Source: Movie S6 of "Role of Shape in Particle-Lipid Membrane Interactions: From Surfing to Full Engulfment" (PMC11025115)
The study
The authors mix giant unilamellar vesicles (GUVs, cell-free DOPC lipid membranes) with micrometre-sized SU-8 polymer rods and a non-adsorbing polymer, polyacrylamide (PAM), which creates a tunable rod-membrane attraction by depletion. They test how rod shape, orientation, membrane tension and adhesive strength affect rod-membrane interactions.

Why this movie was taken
It belongs to the part that varies vesicle tension, here low (order 10^-8 N/m), with PAM at 0.5 wt% or more (exact value not stated for this movie). Two panels, each with one vesicle and one rod: left, a curved rod (round tips); right, a straight rod (flat tips). Images combine fluorescence and bright field: the membrane carries a rhodamine-labelled lipid; the rods are not fluorescent and show in bright field. The paper does not identify the bright spots. A magnet was sometimes used to position rods; whether it was here is not stated. Printed clock 0.0 to 15.0 s; scale bars 10 µm.

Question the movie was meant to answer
How do a curved and a straight rod interact with a low-tension vesicle membrane, and do their position and orientation relative to it change over time?

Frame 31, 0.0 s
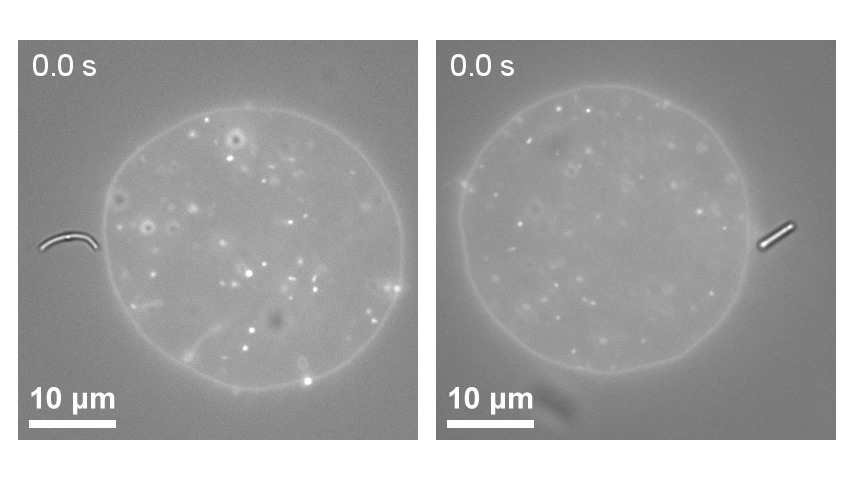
This is a cell-free system in which each DOPC vesicle, a fluid lipid bilayer about 30-35 µm across, faces a single SU-8 rod in a polyacrylamide solution. The polymer does not adsorb. Its coils are excluded from a thin layer along each surface, so when rod and membrane come close these layers overlap, the coils gain free volume, and the two surfaces are pushed together. The adhesion energy grows with contact area, so lying along the membrane should pay more than touching with a tip. Opposing it are the costs of bending the bilayer and pulling area out against tension. At about 10^-8 N/m, with a typical DOPC bending stiffness, tension matters only beyond a few micrometres, so bending should dominate around a thin rod. The movie asks how each rod shape settles that balance.

Both rods are still outside, each with one tip toward the membrane and most of its length in solution, and neither membrane is visibly deformed there. Depletion acts only over roughly the coil size, so this image cannot tell whether adhesion has begun. The left vesicle is slightly out of round and has faint rhodamine-labelled strands extending inward, probably lipid tubes holding spare area, which fits low tension. The bright spots may be small vesicles or lipid aggregates.

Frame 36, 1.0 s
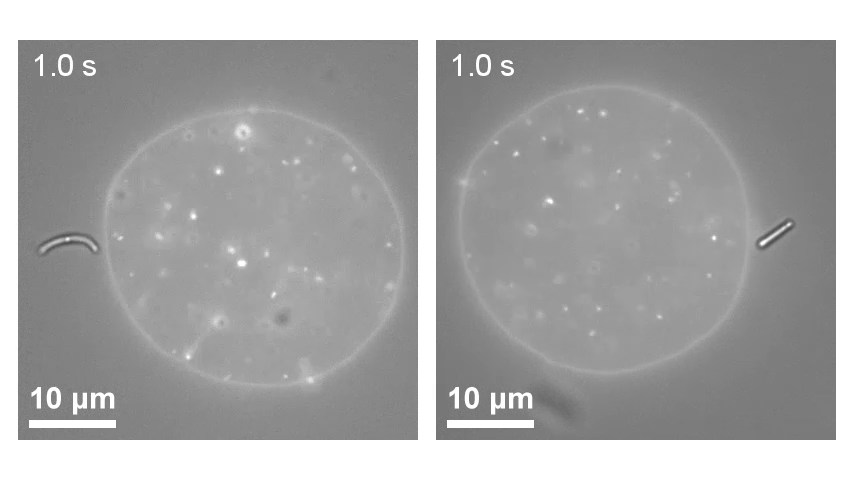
Neither rod has visibly engaged its membrane yet: over this second both keep nearly the same position and angle, one tip about a micrometre from the rim, and the bilayer facing them is not drawn out or dented. That gap far exceeds the depletion range, so strong adhesion is unlikely, although contact out of the focal plane cannot be excluded. The rods' stillness is therefore not evidence of binding. Drag from the polymer solution probably slows them, and a magnet or the chamber floor could also hold them.

Inside the vesicles, the small bright bodies shift by micrometres within fractions of a second, consistent with Brownian motion in a thinner lumen. The left vesicle's inward strand bends and swings while its base stays at the membrane, supporting a flexible lipid tube continuous with the bilayer. Both outlines also change subtly, probably thermal undulations that low tension permits, so spare membrane appears available if a rod does adhere.

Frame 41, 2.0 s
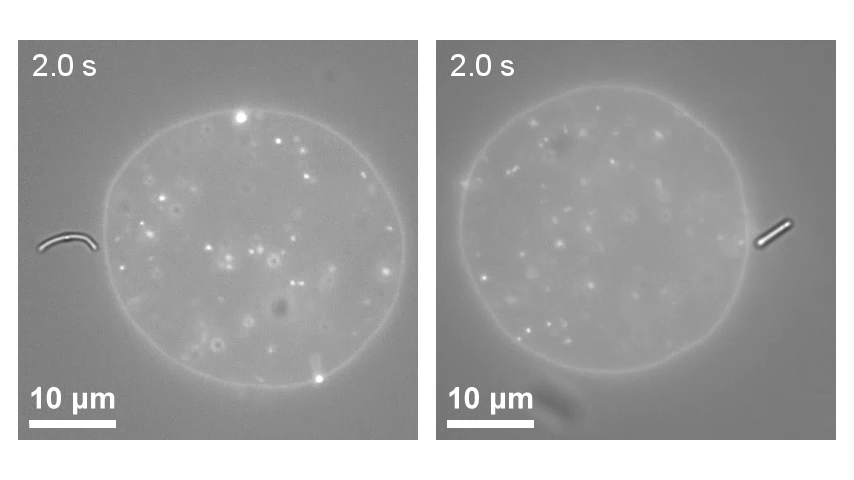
Neither rod has yet engaged its membrane. Over this second each keeps its orientation with one tip roughly a micrometre from the rim, any shift is only a few tenths of a micrometre, and the facing bilayer stays smooth. Depletion cannot pull across such a gap, so adhesion probably still awaits slow diffusion, or positioning, to bring the surfaces together.

The left vesicle shows how mobile its own structures are. A short inward stub and the bright spot at its base slide steadily about a micrometre along the rim, as expected of an attachment carried in a fluid bilayer, though slight rotation of the vesicle could do the same. The longer strand fades, more likely swinging out of focus than retracting. A large bright body drifts about 1.5 µm to near the membrane, sharpening from ring to spot, so the ring was at least partly defocus. Brownian motion could explain its drift, and nothing shows that it binds.

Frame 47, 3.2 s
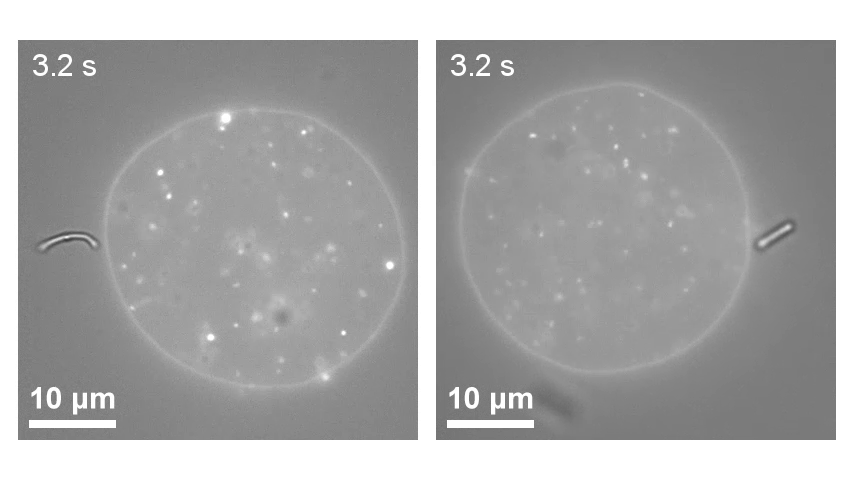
Neither rod has bound yet. Both still point a tip at the rim from just under a micrometre away, and their shifts of a few tenths of a micrometre are too small to show an approach. The facing bilayer forms no cusp or dent, so depletion probably still has no overlapping surfaces to act on.

The membranes themselves are the active element. The right vesicle's upper contour changes from smoothly round to a gentle bulge with a flatter shoulder, far from the rod, probably a thermal undulation: at about 10^-8 N/m, thermal energy alone can move a membrane by several tenths of a micrometre. Such fluctuations could help close the gap.

In the left vesicle, the large bright body, now about a micrometre inside the upper rim, holds nearly still, then shifts about 1.5 µm parallel to the membrane, while the lower stub slides less and more evenly. Both circulate in the same sense, so slow rotation may contribute, but their unequal timing argues against rigid rotation alone. The stub's slide fits an attachment carried in a fluid bilayer; the bright body may be tethered or simply free in the lumen.

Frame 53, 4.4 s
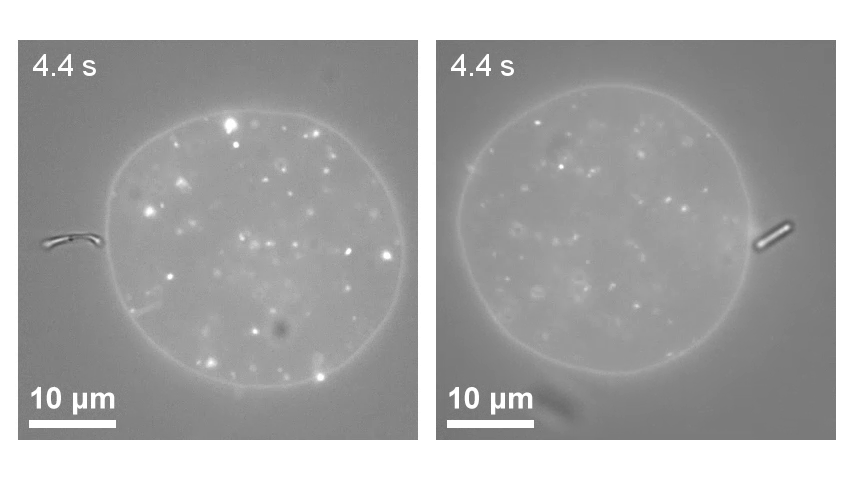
The curved rod is now turning about its own length, still without visible binding. Its arch flattens progressively over the interval and its middle loses its uniform contrast, as expected if the plane of the arc is tilting out of the focal plane, since a stiff SU-8 rod should not straighten. Its near tip also gains several tenths of a micrometre on the membrane, leaving roughly half a micrometre. Rotational Brownian motion could do this, and a magnetic torque is possible. The straight rod barely shifts, its tip now so near the rim that glow hides any contact, but neither bilayer is clearly drawn out or dented.

The right vesicle's upper bulge relaxes back to a round contour within about a second, supporting a thermal undulation. In the left vesicle, the shorter of the two inward strands is sharp again from the same base, so it had probably swung out of focus, while the longer one stays hazy.

The bright body near the left vesicle's upper rim moves inward by roughly half to one micrometre, which favours a loosely tethered or free lumenal body over one embedded in the bilayer.

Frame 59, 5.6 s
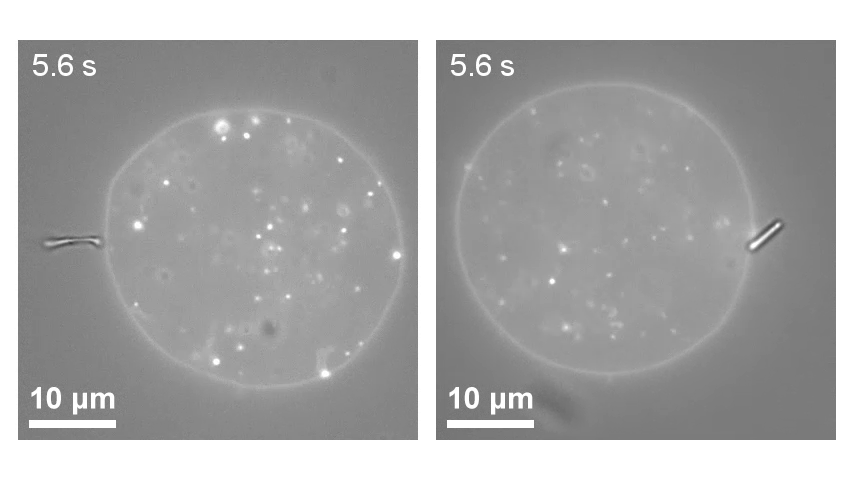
The straight rod is now probably starting to adhere. It advances about 0.7 µm toward the vesicle, more than in any earlier interval, until its near tip reaches the rhodamine-labelled rim. As it advances it swings by roughly 10° toward lying along the membrane, mostly after the first half second. Depletion could drive this turn, because rotating about a touching tip increases the overlap area. Brownian motion or a magnet could also produce one such step. No wrapping or dent is clear, so the membrane has not visibly deformed around the rod.

The curved rod keeps turning about its length, and its arch now projects as almost straight, but it moves little toward the vesicle. The left membrane facing it flattens and forms a shoulder above the rod, while a gap of roughly half a micrometre seems to remain at the tip. A thermal undulation of slack membrane is therefore likelier than a pull by the rod. The stub at the lower rim shifts again along the bilayer, showing lateral mobility.

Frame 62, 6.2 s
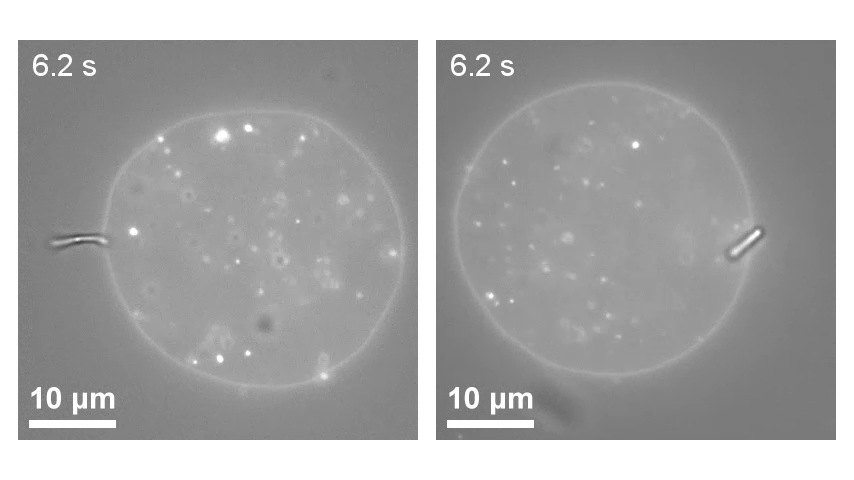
The straight rod is probably being wrapped by the membrane. It advances about 2 µm inward, barely at first and fastest in the last 0.2 s, until more than half its length projects inside the rim. A low-tension bilayer can fold inward around the rod, gaining adhesion energy as contact grows, with spare area to feed the pocket. A rod sliding over the vesicle's curved surface would have to climb several micrometres at this depth, so its fairly sharp image favours inward wrapping. No labelled coat is resolved, so the degree of wrapping is unknown, and a magnetic push remains possible. It enters obliquely, tip first, at a nearly constant angle of about 40°, so the turn toward lying flat that came with contact goes no further once entry begins.

The curved rod stays put, then jumps about 0.8 µm in the last 0.2 s, its tip reaching the rim; adhesion may be starting. Its bend shows again, consistent with continued rolling. The shoulder above it smooths out while another forms on the far side, supporting thermal undulation.

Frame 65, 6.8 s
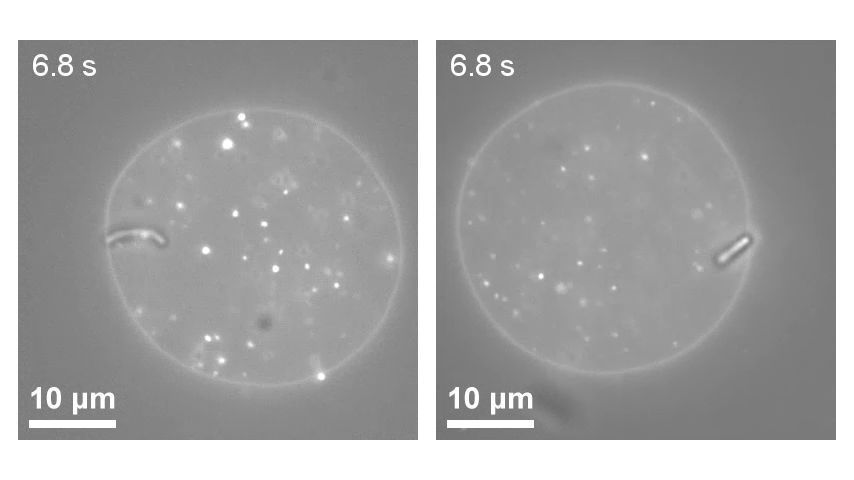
The membrane now engulfs the curved rod along nearly its whole length within about 0.4 s. The rod slides in tip first, about 3 µm in each of the first two 0.2 s steps, then halts with its rear tip at the rim. This fits adhesion-driven wrapping: each newly covered length pays energy until little bare surface remains, and a membrane neck could then hold the tip at the vesicle wall, as reported for wrapped dumbbell particles (PMC10214445). Piercing or a magnetic push would not readily explain stopping exactly there, and a rod climbing over the vesicle would probably defocus. No labelled coat is resolved here, but in this paper's tip-first engulfment movie (Movie S4) fluorescence-only frames show labelled lipid along an engulfed rod, reaching the vesicle wall, so a coat is likely here too.

The lumen barely responds. The rod tip overtakes a bright body just inside the rim, which then probably lies against the rod within about a micrometre of where it was, while another body farther in comes into focus.

The straight rod goes about 1.5 µm deeper, mostly in the first 0.2 s, and turns several degrees back toward the vesicle's normal. It then slows with its outer tip at the rim, where the bilayer forms a slight point, suggesting attachment.

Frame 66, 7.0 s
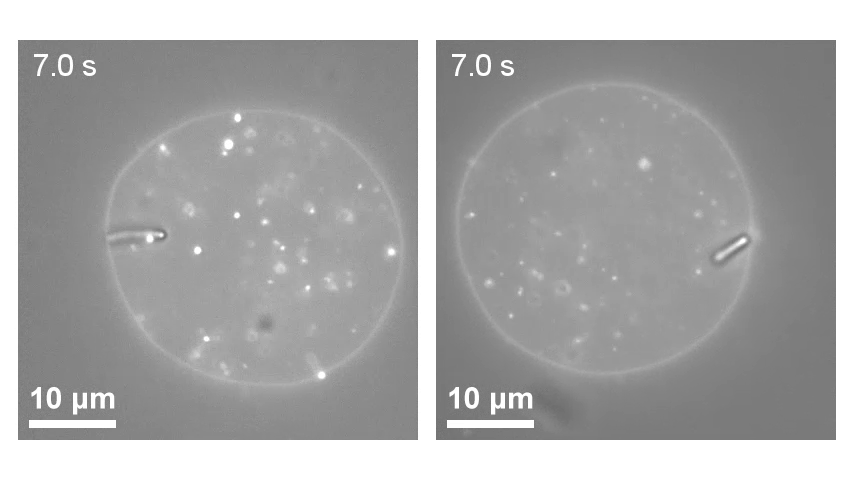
The membrane appears to hold the engulfed curved rod at one end while leaving it free to roll. The rod gains no further depth and its outer tip stays at the rim, but its arch flattens almost to a straight line within 0.2 s and its inner tip swings by nearly 1 µm. A stiff rod should not unbend, so the arc's plane is probably tilting out of focus. A fluid bilayer coat would allow this while a neck retains the tip; residual membrane torque, Brownian rotation or a magnet could drive it. A bright body lies beside the rod, probably the one its tip passed on entry, but attachment is unproven.

The left contour flattens above the rod and regains a slight shoulder, so spare area for undulation remains after wrapping.

The straight rod also stays at the rim by its outer tip and pivots only a few degrees, with little further entry. This fits a tip tether, although its extent of wrapping remains unresolved.

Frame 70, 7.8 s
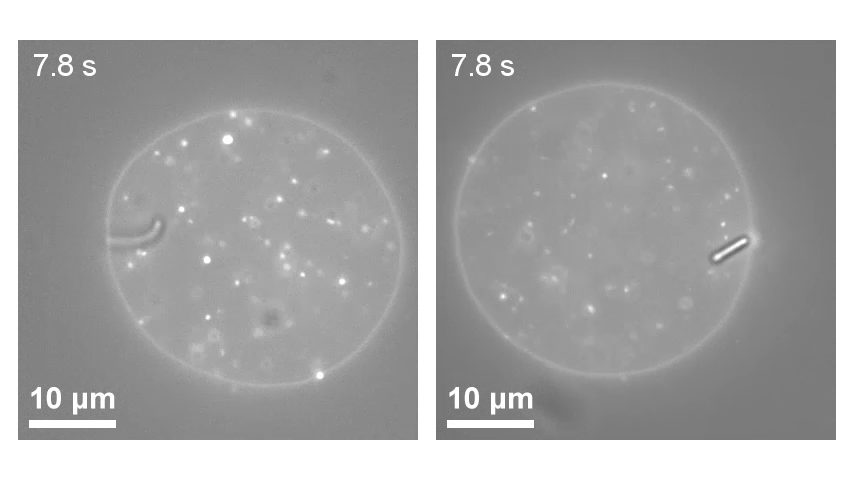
Both rods have almost stopped going deeper and now behave as bodies tethered at the vesicle wall. The curved rod's outer tip stays at the membrane while its inner tip swings sideways by about 1 µm. Its bend returns first as a short hook near that tip, then broadens into an arch as the rod loses focus, and it now curves the opposite way to the arch seen on entry. A stiff rod cannot reverse its bend, so it has rolled past edge-on, through up to half a turn in about a second, while its end stayed held. This supports a neck-like attachment inside a fluid coat. Thermal motion or residual membrane torque could drive it, and a magnet is not excluded.

The bright bodies near the rod end up clearly off its surface, so the one beside it earlier was probably not bound.

The straight rod keeps its oblique angle, with only a slight further advance until about 7.2 s. It then fades and sharpens again, suggesting small movements through focus. The rhodamine signal stays locally stronger and slightly pointed at its outer tip, consistent with membrane gathered at an attachment, although light scattered by the rod could contribute. Neither rod's coat is resolved, so complete wrapping remains unproven.

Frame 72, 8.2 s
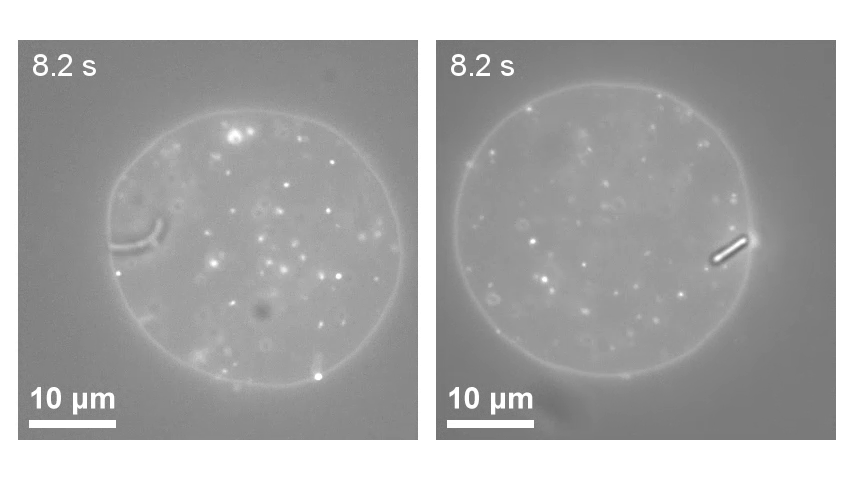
The membrane keeps holding both rods by their outer tips without drawing them deeper, so the fast entry appears to have given way to a tethered state. The curved rod's outer tip slides about half a micrometre along the vesicle wall over 0.4 s while its inner tip stays nearly still. A neck in a fluid bilayer could move sideways like this, because lipids flow around it instead of anchoring it. The arch stays visible and regains contrast, so the rod has probably tilted back toward the focal plane.

A small bright body overlaps the rod's bend and then looks like a short side branch, but it may simply lie above or below the rod, so binding is unproven.

The left contour above the rod flattens into a shoulder again, consistent with thermal undulation of spare membrane. The straight rod turns only a few degrees, and the bilayer stays slightly pointed at its outer tip, as before. How completely either rod is wrapped remains unresolved.

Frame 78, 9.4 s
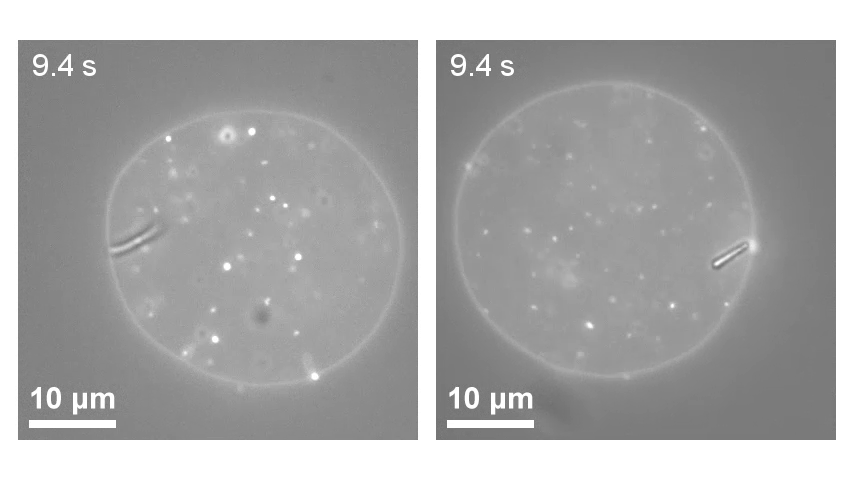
The membrane continues to hold both rods by their outer tips, with no further entry, so the tethered state persists. The curved rod rolls again: its arch stays clear until about 8.8 s, then opens to almost a straight line by 9.2 s as the inner tip blurs. A stiff rod cannot unbend, so its arc is probably tilting out of the focal plane. Its return to a near-straight projection suggests reorientation back and forth rather than settling at one angle, as expected if a fluid coat and neck resist rotation only weakly; magnetic torque remains possible.

The straight rod shifts about half a micrometre along the vesicle wall at nearly the same angle. The bright rhodamine spot at its outer tip moves with it and becomes more compact, strengthening the case that labelled membrane is gathered there, though light from the tip could contribute. The outer end thins while the inner end stays distinct, suggesting slight tilt. Neither coat is resolved, so complete wrapping remains an inference.

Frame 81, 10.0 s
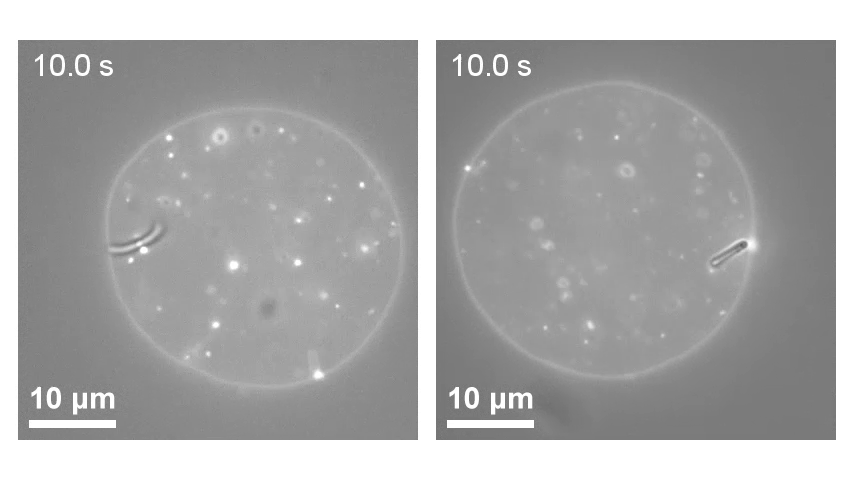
The membrane still holds both rods by their outer tips, with no further entry, and the curved rod keeps reorienting about its hold. Its image blurs at 9.6 s, then the arch returns and is clear by 10.0 s, with the inner end hooked upward. Some of that fading is optical, because bright and dark lumenal bodies and the lower stub's base change focus together at 9.6-9.8 s and then revert. Focus is similar at 9.4 and 10.0 s, however, yet the rod projects as nearly straight at first and clearly arched afterwards, so some real rolling remains likely, driven by thermal motion or possibly a magnet. As a correction, earlier fading of rods and strands may partly reflect such focus shifts rather than tilt alone.

A bright body now touches the bend in projection, but bodies there change position between moments, so binding is unproven. The left contour flattens briefly above the rod, then rounds, consistent with thermal undulation.

The straight rod holds its angle and its bright rim spot, which supports a persistent attachment; its coat remains unresolved.

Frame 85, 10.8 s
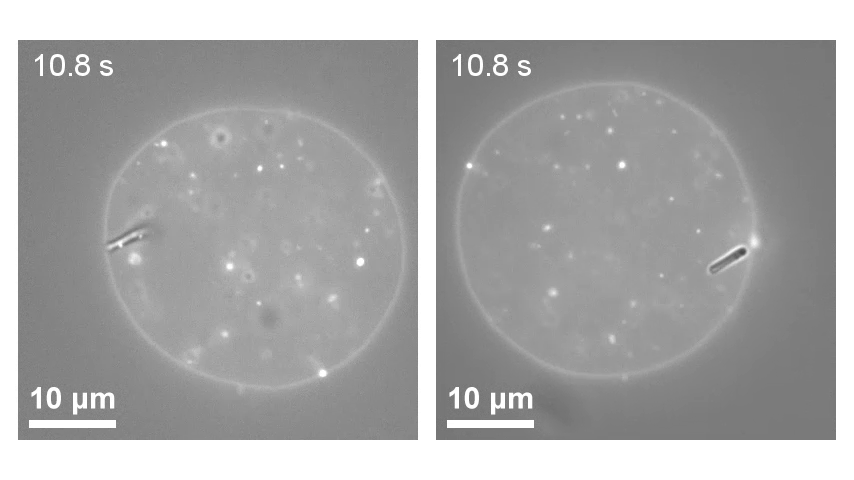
The membrane still holds the curved rod by its outer tip while letting it roll, and the rod now passes edge-on a second time. Its arch starts with the inner end curving one way, opens to nearly straight by 10.4 s, then bends gently the opposite way at 10.6 s, back toward the side it showed on entry. A focus shift cannot reverse a stiff rod's bend, so this is real rolling. By 10.8 s the inner end is blurred and the sharp part shorter, suggesting it also tilts out of plane. A fluid coat and neck would resist such turning weakly; thermal motion or a magnet could drive it. The bright body that overlapped the rod separates by about a micrometre, arguing against stable binding.

The straight rod keeps its angle but shifts by roughly 0.7 µm, mostly after 10.4 s, while the bright rhodamine spot stays on the rim. Their widening separation makes scattered tip light a less likely source. The spot may be gathered membrane or a lipid body, with a short neck possibly linking it to the rod, but none is resolved. I earlier took their shared movement as evidence for attachment; that is now less secure.

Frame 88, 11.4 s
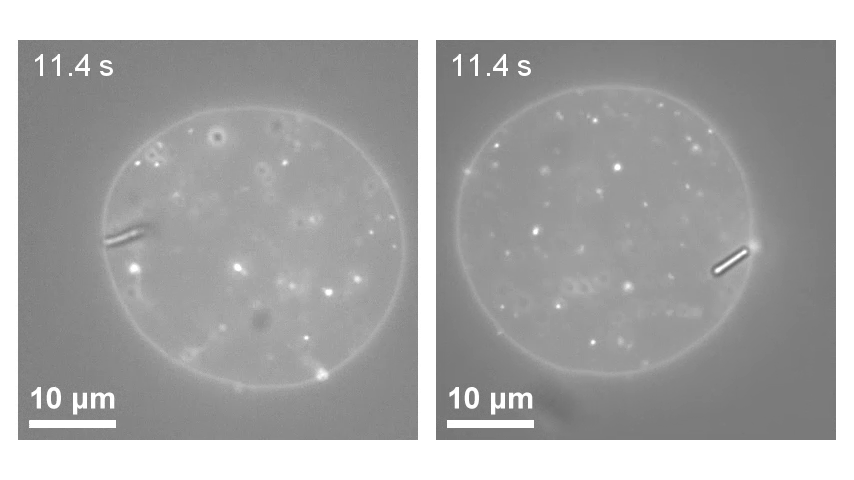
The membrane still retains both rods without further entry, and the curved rod pivots about its held end. After steepening briefly, its sharply imaged part swings more than 10° toward a shallower angle between 11.0 and 11.4 s, while its outer tip slides nearly a micrometre along the vesicle wall. Its inner end stays blurred, so it probably remains tilted out of the focal plane. Both movements fit a mobile neck in a fluid bilayer; thermal motion could drive them, and a magnet is not excluded. The bright specks overlying the rod disappear by 11.0 s, again arguing against lasting binding.

The straight rod keeps its angle, but the gap between its outer tip and the rhodamine-bright rim spot narrows again by a few tenths of a micrometre. A short, flexible membrane link could permit this, though chance movement could too. Its core turns from dark to bright at 11.2 s just as a spot on the opposite rim dims, so a focus shift is likelier than a change in wrapping.

